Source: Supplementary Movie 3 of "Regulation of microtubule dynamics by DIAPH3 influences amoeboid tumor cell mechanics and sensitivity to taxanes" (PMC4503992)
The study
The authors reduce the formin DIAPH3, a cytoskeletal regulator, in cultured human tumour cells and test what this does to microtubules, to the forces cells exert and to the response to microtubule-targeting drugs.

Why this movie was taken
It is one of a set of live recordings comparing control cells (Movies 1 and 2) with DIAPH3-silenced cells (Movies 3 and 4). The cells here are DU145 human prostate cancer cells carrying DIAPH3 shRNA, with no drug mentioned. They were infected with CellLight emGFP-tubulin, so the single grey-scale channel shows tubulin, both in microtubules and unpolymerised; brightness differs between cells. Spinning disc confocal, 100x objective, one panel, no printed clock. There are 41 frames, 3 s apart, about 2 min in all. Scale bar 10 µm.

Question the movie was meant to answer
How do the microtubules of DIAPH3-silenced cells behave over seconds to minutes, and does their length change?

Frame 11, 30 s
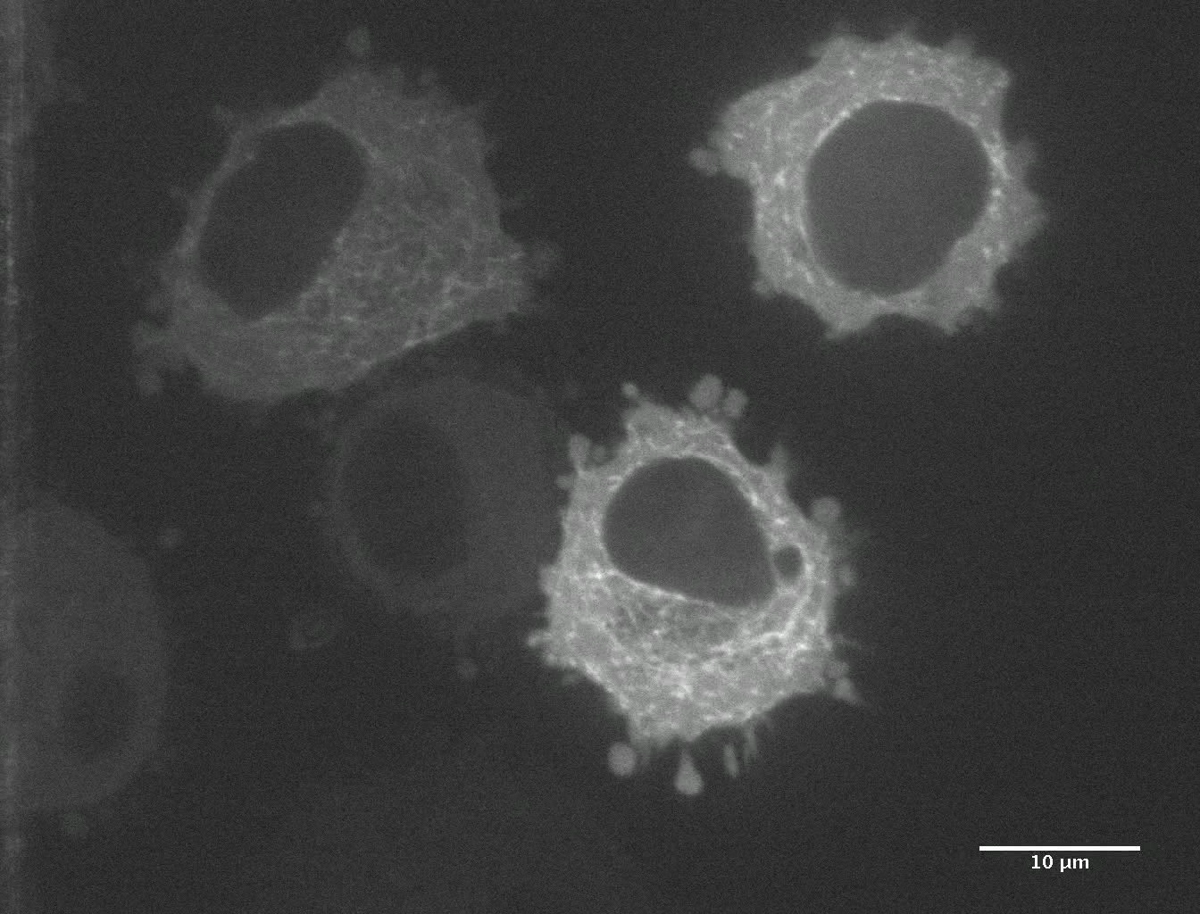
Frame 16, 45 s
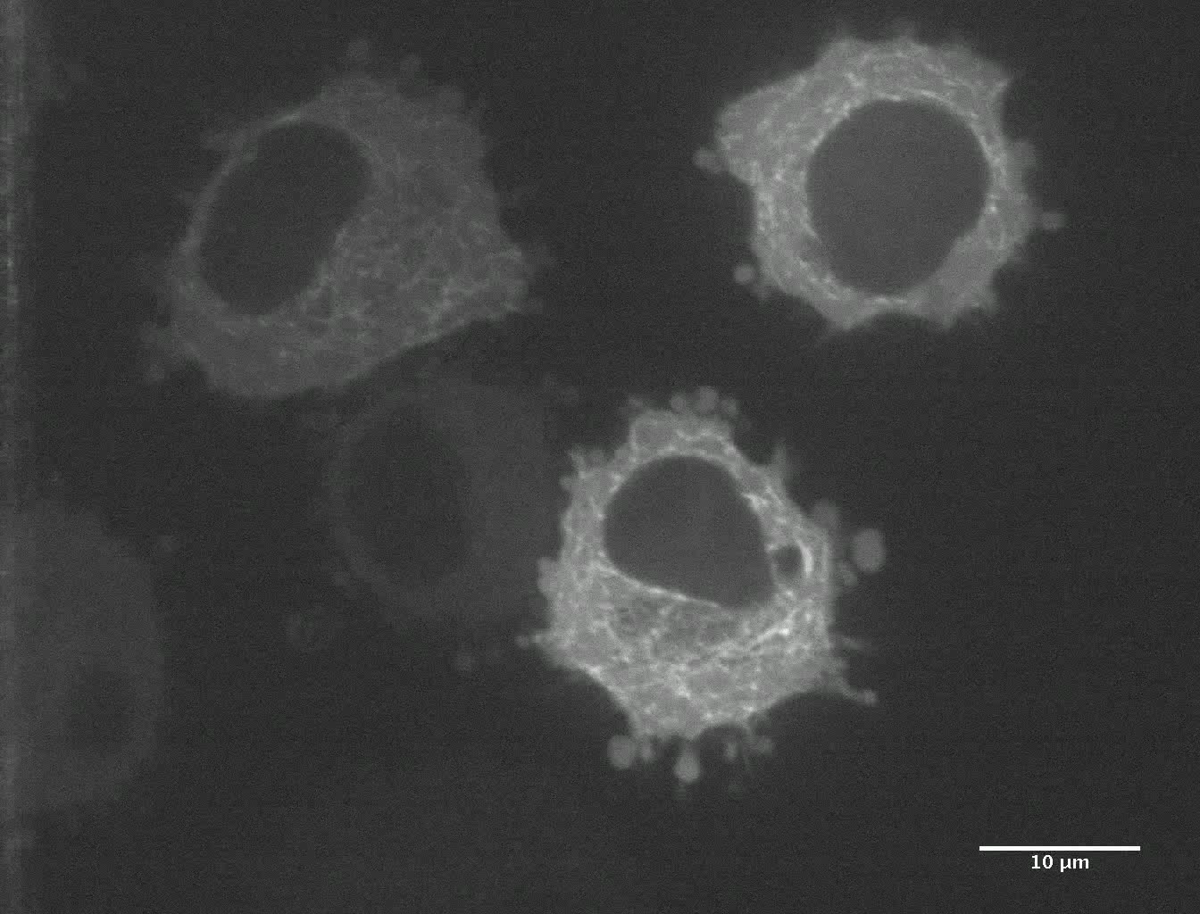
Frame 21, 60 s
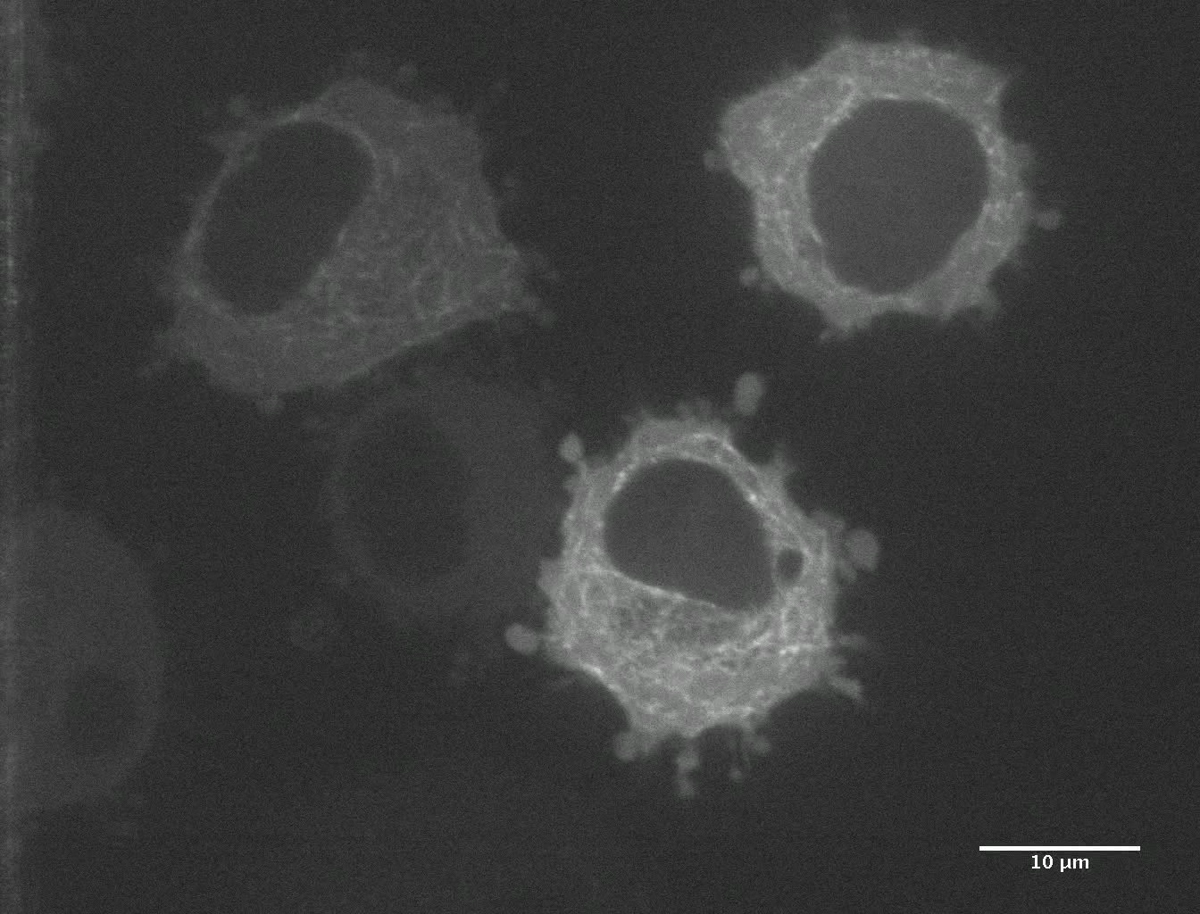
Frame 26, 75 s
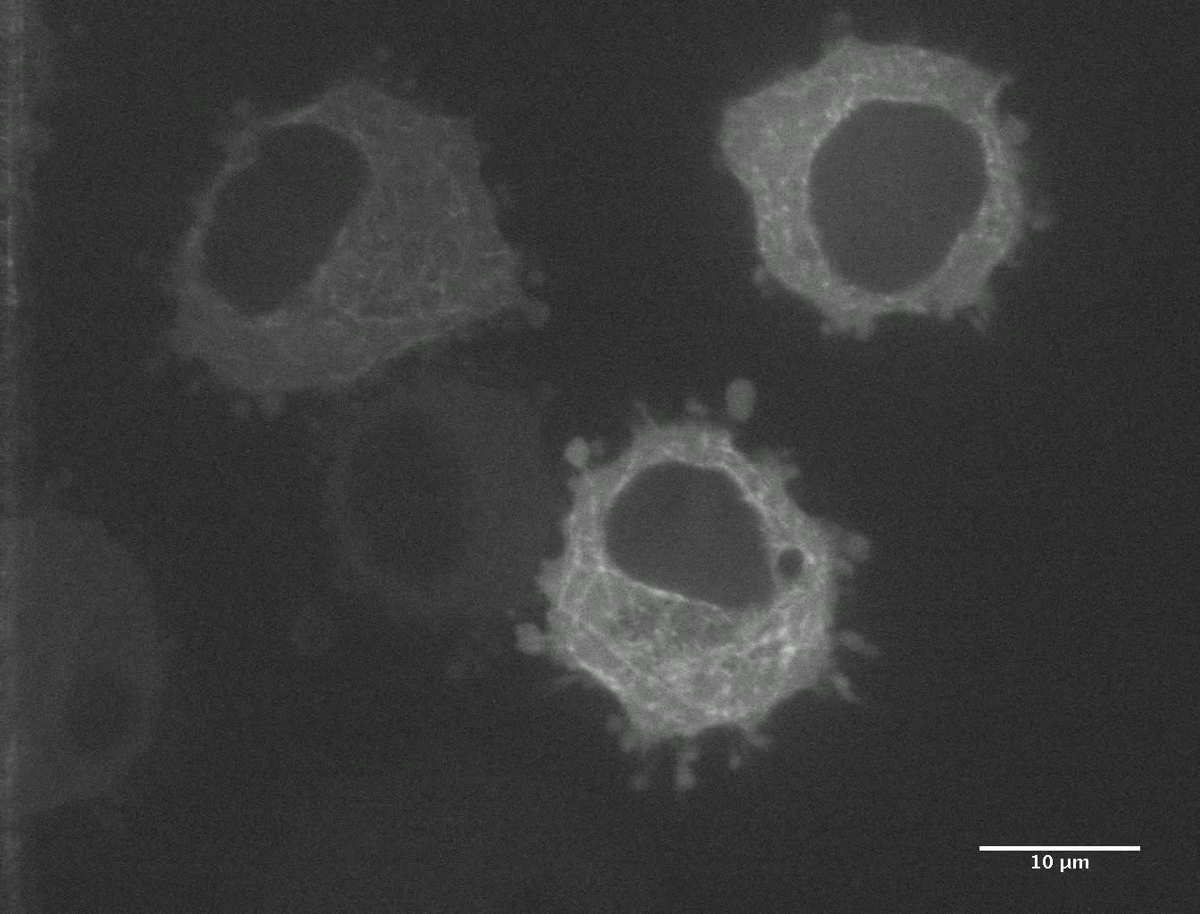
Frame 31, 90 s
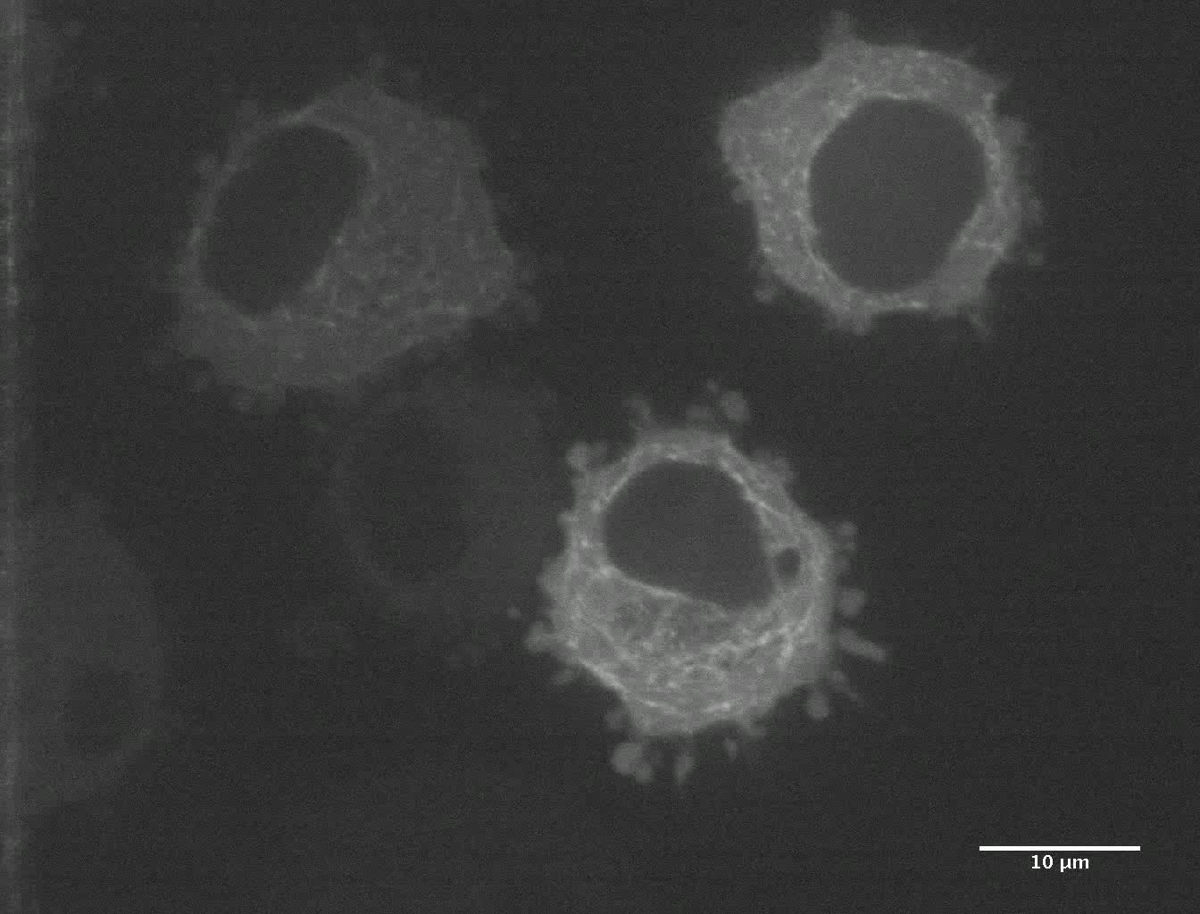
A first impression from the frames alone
Large tubulin-filled blebs sit clear of the margin with no resolved neck, raising the possibility of oncosome-like shedding. Both bodies are about 2-2.5 µm, appear within one or two frames, and lie beyond a dark gap from the cell body. Later they shrink or move inward, which favours a hidden connection. Micrometre-sized vesicles released from blebbing prostate cancer cells (large oncosomes) have been linked to DIAPH3 loss in earlier work. It is an inference that some of these are oncosome precursors on thin necks; ordinary blebs attached above or below the plane explain them as well. Whether the neck stays open decides between repair and release.

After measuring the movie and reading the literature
Seemingly detached large blebs pull back in
Two blebs of about 2-3 micrometres that seem to float beside one DIAPH3-silenced prostate cancer cell pop out within seconds, barely move and shrink back (2 of 2), as attached blebs do; release of such blebs by these cells had already been filmed by overlapping authors.

A bleb is a pocket of membrane pushed out where the cortex gives way. Usually a new actin cortex draws it back; sometimes it is released as a large vesicle. Cells lacking DIAPH3 are known for both. Were two free-looking blebs in this movie on their way out?

First, what cannot be tested: a neck, and exchange of tubulin through it, need z-stacks, a membrane marker or photobleaching. The single tubulin plane has none of these.

The observation holds for 2 of 2 blebs on one cell. At 39 s a 2.7 x 2.1 µm oval appears beside the vacuole; at 54 s a 3 x 1.9 µm oval appears at the nuclear end. The first advances 2.3 µm in one 3 s interval. Each has a darker gap. For the first no neck is resolved, though the gap is about half as bright as the bleb; the second stands on a hazy column that was there beforehand.

Both then return to the margin, by about 90 and 105 s. The first keeps its brightness relative to the nucleus while shrinking; the second dims late, which is ambiguous. Both move about 0.1 µm per axis between frames. A free sphere should move over 1 µm, and a really free body in a control movie shows what this looks like: it flickers through focus with median steps of 0.7 µm, though it too pauses. Seven of nine followed bodies in the two silenced movies shrink, fade or move in; two are still out at the end; none was seen to leave. These are examples, since both automatic counts failed.

Attached blebs with necks out of plane fit best. The open neck is inferred, and focus changes or a vesicle stuck to the cell are not strictly excluded. The controls were sampled too thinly to say whether DIAPH3 matters, and one of them contains free bright bodies of unknown origin.

The source paper speaks of blebbing and shedding in general; Fig. 2g appears to show this field but follows microtubules. PMC4484459, by overlapping authors, already describes DIAPH3-silenced DU145 cells with RFP-tubulin releasing a bleb as a large oncosome. Bleb cycles of about 48 s with retraction are known in HT-1080, PMC6461924. Only the seconds-scale detail of two blebs is left.

Verdict: real blebs, ordinary retraction; the oncosome idea is known for these cells and is not supported by these two.

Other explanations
1. Large vesicle (oncosome) released during the movie: under 3% for A and B. For: size, apparent gap. Against: 2 of 2 return to the margin and stay nearly fixed, unlike the free body in s3.
2. Oncosome precursor on a neck that closes and reopens: about 3%. For: no neck resolved in A. Against: shrinkage starts within about 12-15 s. Exchange not measured.
3. Already present above or below and swinging into the plane (a variant, still attached): 10-15% for the abruptness. For: faint haze precedes A, a column precedes B. Against: smooth later decline.
4. Artefact: under 1%; 12-17 frames each and recurs in s5.

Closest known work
PMC4484459 (opened by keyword passages; figures and movie not seen) is nearest. Same: DIAPH3-silenced DU145, fluorescent tubulin, blebs of 1-10 µm; Fig. 1B and its Supplementary Movie 1 follow a bleb released as a large oncosome, frames 30 min to 1 h apart; more vesicles over 1 and over 2 µm than parental cells by flow cytometry. Differs: here 3 s sampling shows return, not release. Left as new: only seconds-scale detail of two retracting blebs.
PMC6461924 (opened): bleb cycles of about 48 s in HT-1080 with retraction, and vesicle shedding; different cell, stimulus, label, smaller blebs.
PMC10753850 (opened): commentary; some blebs stay continuous, others dissociate as large oncosomes.
PMC4632591 (abstract only): model of bleb retraction by cortex regrowth.
Not in the open collection: PMC3494074, PMC2853876, PMC3483805.

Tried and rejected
Automatic counts of free bodies: a check (fixed threshold merges blebs with cells) and a check (listed neither A nor B, so it failed its positive control). Neither count is used; a check served only to suggest places to look.
Half-maximum tracking failed for A because the gap exceeds half the bleb's brightness; a check uses a rising cut-off, which understates late areas and jumps between two linked objects for the second s5 body.
The first crop for B missed it; redone in a check.
A dim ring of about 3 µm near (315, 630) stays in place all movie. It may be an old vesicle, debris or an out-of-plane cell part; its birth was not seen, and its tracking fails after about f30.
The free bodies in control s3 may be vesicles, debris or aggregates; whether they are one object is unclear, and the long jump between f16-17 and f22 spans unseen frames. The rms in that call includes false picks, so only the median is quoted. They count against any idea that free tubulin-bright bodies are confined to silenced cells.

